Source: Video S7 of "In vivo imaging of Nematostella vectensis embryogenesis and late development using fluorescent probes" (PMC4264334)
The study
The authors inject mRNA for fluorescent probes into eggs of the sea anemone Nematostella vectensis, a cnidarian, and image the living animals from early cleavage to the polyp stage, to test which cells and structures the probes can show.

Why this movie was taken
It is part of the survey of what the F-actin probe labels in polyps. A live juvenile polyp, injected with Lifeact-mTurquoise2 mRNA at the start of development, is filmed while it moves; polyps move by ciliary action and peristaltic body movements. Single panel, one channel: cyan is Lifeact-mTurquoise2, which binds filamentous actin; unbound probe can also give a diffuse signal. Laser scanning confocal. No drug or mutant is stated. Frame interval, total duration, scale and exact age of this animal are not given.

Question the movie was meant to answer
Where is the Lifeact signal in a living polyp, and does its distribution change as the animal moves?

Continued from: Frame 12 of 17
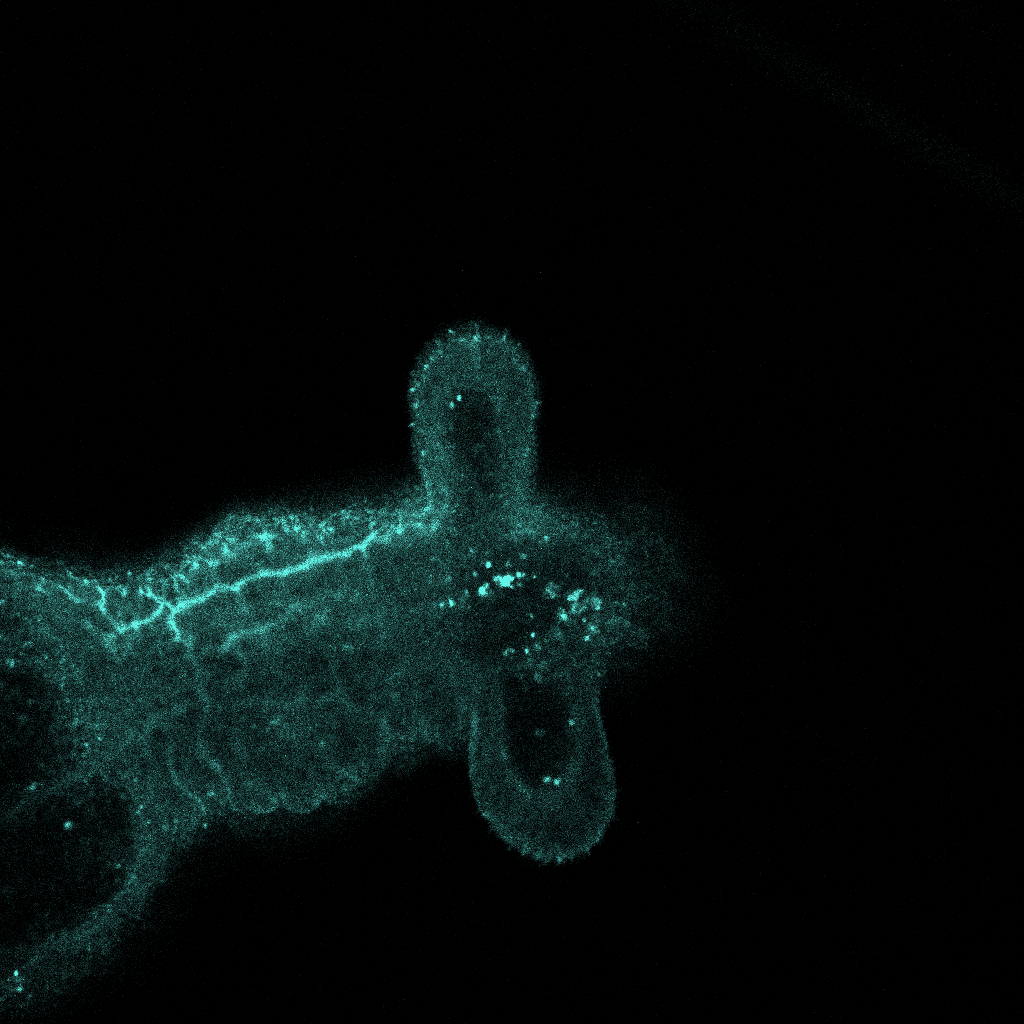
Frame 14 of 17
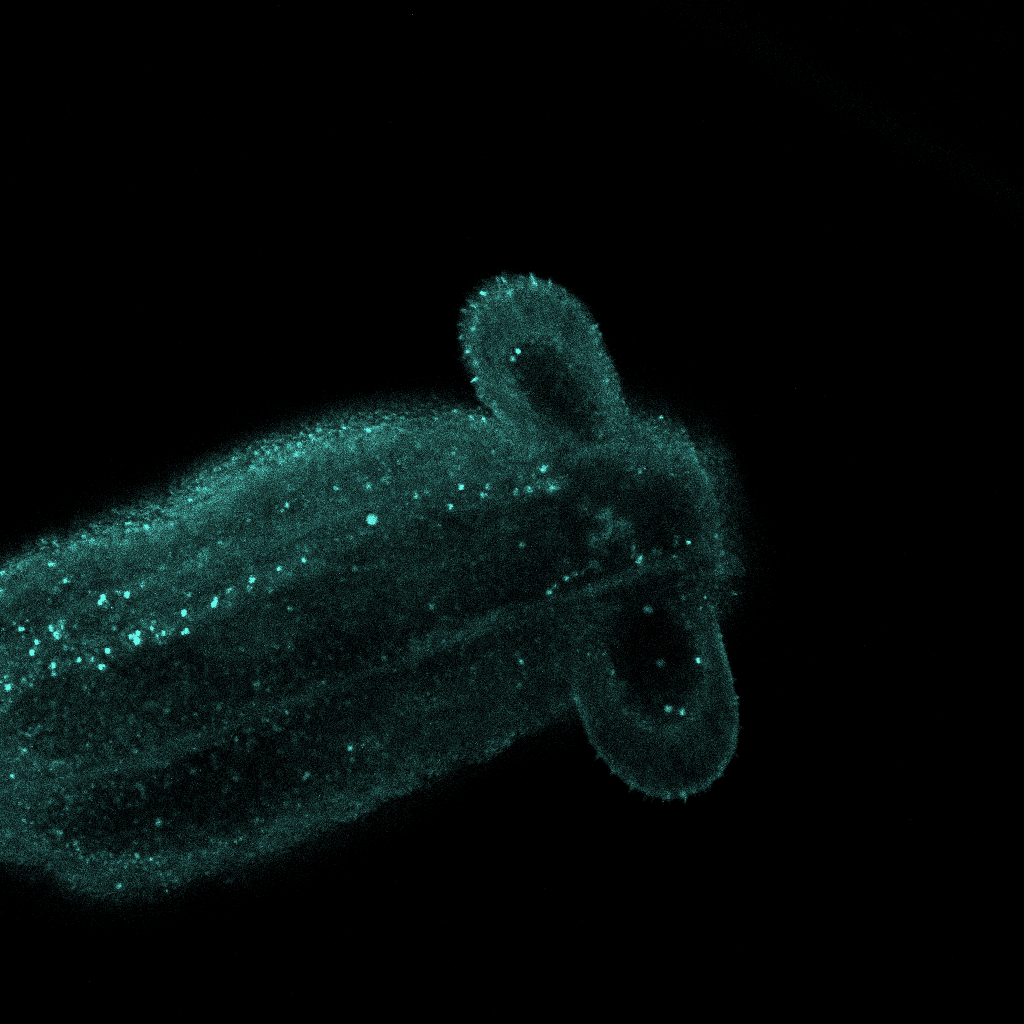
The peristaltic constriction sweeps aborally and leaves the field, and the column behind it relaxes into a wide, smooth tube. As the pinch moves back, the stretch behind the tentacles inflates and two long gut spaces open along a thin partition, probably a mesentery. Circular muscle there has probably released, letting gut fluid refill the oral half and helping push the head forward, though a deeper optical section would also reveal more lumen.

The long Lifeact line first shrinks to a short stretch beside the tentacle, while branching lines remain only at the departing constriction; both are then gone. The image becomes less noisy as the line fades, so the detector setting probably changed too, but the lines still clear at the constriction in the same image show that this alone does not explain the loss. A crease, or muscle bunched by contraction, now fits the line better than a lasting structure, unless it left focus. The relaxed wall keeps faint lengthwise bands, a speckled surface and actin-rich points on the tentacles.

Granules now line up in lengthwise rows, and they largely keep their arrangement as the wall settles, further evidence that they are held in mesentery tissue.

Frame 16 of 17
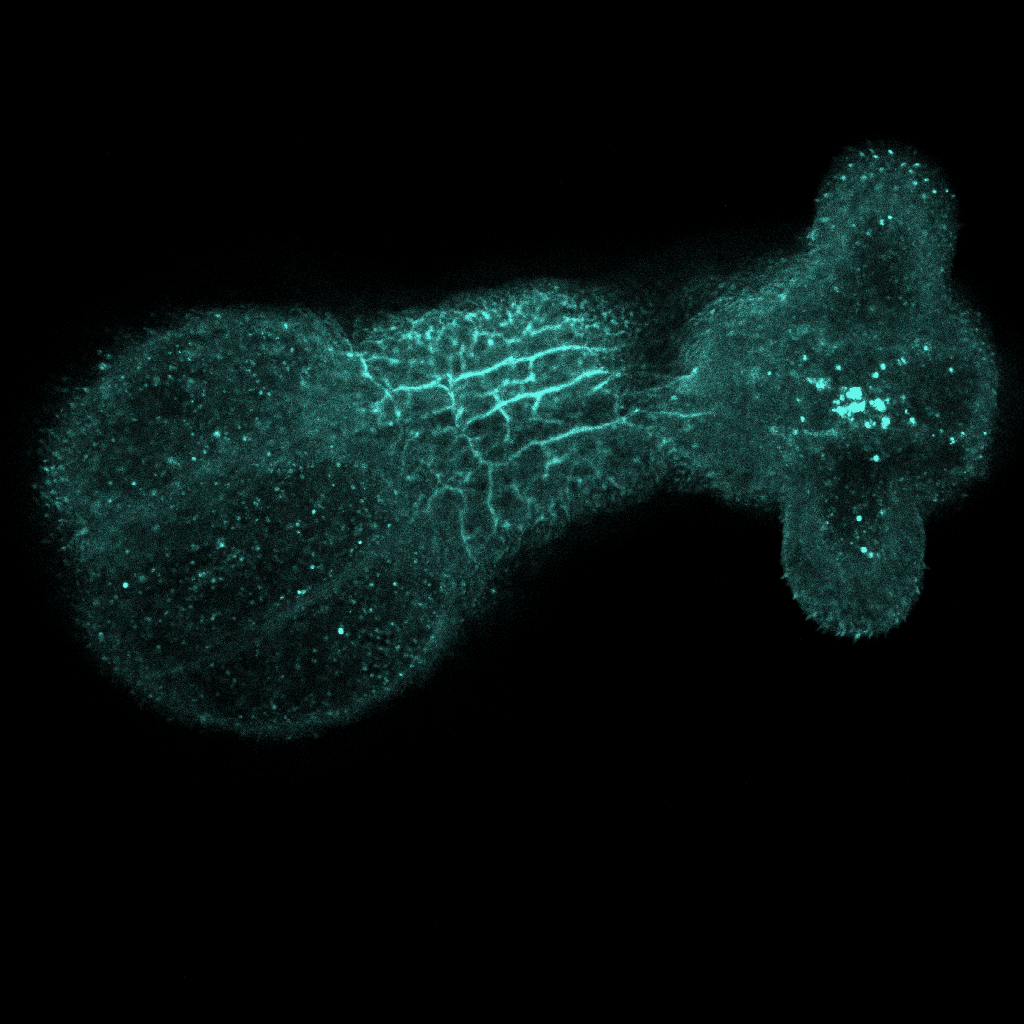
The polyp stays relaxed, its column a wide tube and its head still advancing slightly; in the next view it is contracted hard behind the head. The column there is a waist about half as wide as the swollen aboral bulb and tightest just behind the tentacles. Circular muscle has probably closed this stretch and driven gut fluid aborally. The background, noise and section depth all change between the two views, so recording was probably interrupted. I cannot tell whether the contraction followed directly from the rest, or whether it travelled there or began there. A similar pair of bright granules in each tentacle suggests it is the same animal.

Lifeact lines are present only at and beside the waist, as strong, mainly lengthwise lines joined by crosswise branches into a net. The stretched bulb in the same image has just fine points and faint bands, so this contrast does not come from changed settings. It supports reversible buckling of a compressed wall, with infolded cortical actin stacked along creases, although bunched muscle may contribute. The image now seems to take in more depth, because the tentacles' surface points appear face-on over their lumens. That would reveal more of the net, and it means the shorter, dimmer-lumened tentacles do not show whether they lost fluid. Granules cluster in the presumed pharynx, perhaps for the same reason, or through squeezing or head rotation.

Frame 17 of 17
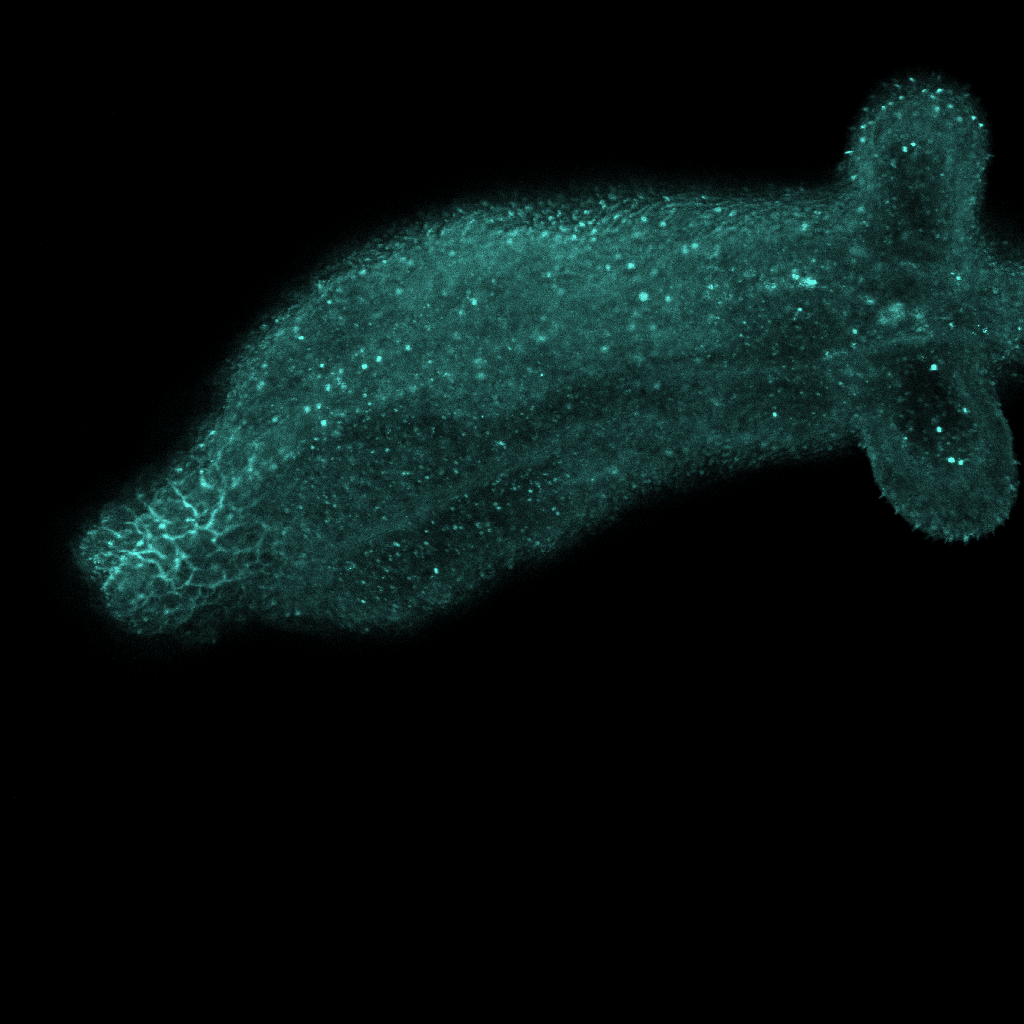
The contraction now sits at the aboral end, and the polyp's column is full. The stretch behind the tentacles that formed the waist is a smooth tube, and a small, puckered tip has replaced the swollen bulb. Circular muscle has probably released orally and, together with longitudinal muscle, squeezed the tip, driving gut fluid back toward the head. The longer, clearer-lumened tentacles would fit this, and the head has advanced. Image noise changes again between the two views, so the time between them may be long. An oral-to-aboral wave is a plausible link, since radial contractions in this species start as a local pinch and propagate aborally [PMC6825365]. Its passage is not seen, however, and this may be a different wave from the one that formed the waist.

The former waist has no Lifeact net, while a finer, polygonal mesh with no preferred direction marks the tip, which was smooth when inflated. Compressed tip and stretched column lie in one image, so their difference does not depend on the changed settings. The tip's mesh fits a wall compressed along both axes. Across the movie, strong lines recur wherever the wall is compressed, while surface points persist. Redistribution by folding or muscle bunching explains this without F-actin turnover, although shifts in optical section remain a confound.

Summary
The polyp works as a muscular tube around gut fluid. Circular muscle probably narrows one stretch while longitudinal muscle shortens others, and the displaced fluid inflates whatever is relaxed. No time interval is given, so times are frame numbers. The movie is probably joined from separate runs: field, background or image noise changes abruptly after frames 9, 15 and 16, and noise also changes after frame 12 in the same field. In the first run, the mid-column is pleated in frame 1 and smooths by frame 2. A neck forms behind the pharynx in frame 3 and holds through frame 4 while the aboral end swells. The constriction has moved aborally by frame 6. By frame 8 the tip is a compact cone and a new neck has formed; the tip refills in frame 9. The whole polyp also shifts headward through frames 4 to 9, by crawling or drift. In the second run, a constriction behind the tentacles (frame 10) tightens slightly in frame 11, moves aborally in frame 12 and leaves the field by frame 14, with the column relaxed behind it. Frame 16 shows a waist behind the head and frame 17 a full column with only the tip contracted; no continuous sequence links these two. The followed waves run from mouth to aboral end, as reported for this species [PMC6825365].

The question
The movie answers this partly. Lifeact signal is diffuse through the body wall, concentrated in the speckled column surface and in fine points on the tentacles, with faint lengthwise bands that may be mesentery muscle. Its distribution does change with movement: strong lines appear in contracted stretches (frames 1, 4, 8, 16 and 17) and are absent from the relaxed column in frame 14, while the tentacle points persist. The best evidence is the followed sequences (frames 3 to 8 and 10 to 14) and the contrast between net and stretched wall within single images (frames 16 and 17). Comparing frame 16 with frame 17 is weaker, because imaging conditions differ and the interval is unknown. Optical sections of a shifting animal cannot tell folded cortical actin from bunched muscle, or exclude focus changes. Nothing seen requires F-actin turnover.

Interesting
First, line pattern follows the likely direction of compression. In frame 4 about four-fifths of line length on the neck's outer side runs near the body axis, while lines inside the bend are mostly crosswise; the tip mesh in frame 17 has no preferred direction. The body wall may buckle along preferred paths, perhaps cell borders. I am moderately confident of the pattern and unsure of the cause. Lifeact with a membrane marker, imaged as fast volumes, would show whether mesh lines are cell borders, folds or muscle, and whether they recur at the same sites.

Second, a new neck is present behind the pharynx while the tip is still contracted (frame 8). Waves may start at a favoured oral site. In other work, untreated polyps made at least one wave per minute and a nicotinic receptor blocker reduced waves, which suggests neural control [PMC6825365]. Confidence in a fixed start site is low, with few cycles and gaps. Longer timed recordings with muscle calcium imaging, with and without that blocker, would test this.

Third, bright granules largely keep their arrangement as the wall moves (frames 13 to 15), suggesting that mesentery tissue holds them. I am fairly confident they are tethered, but their identity is unknown. Uninjected polyps would reveal autofluorescence, and lipid or lysosome dyes could help identify them.

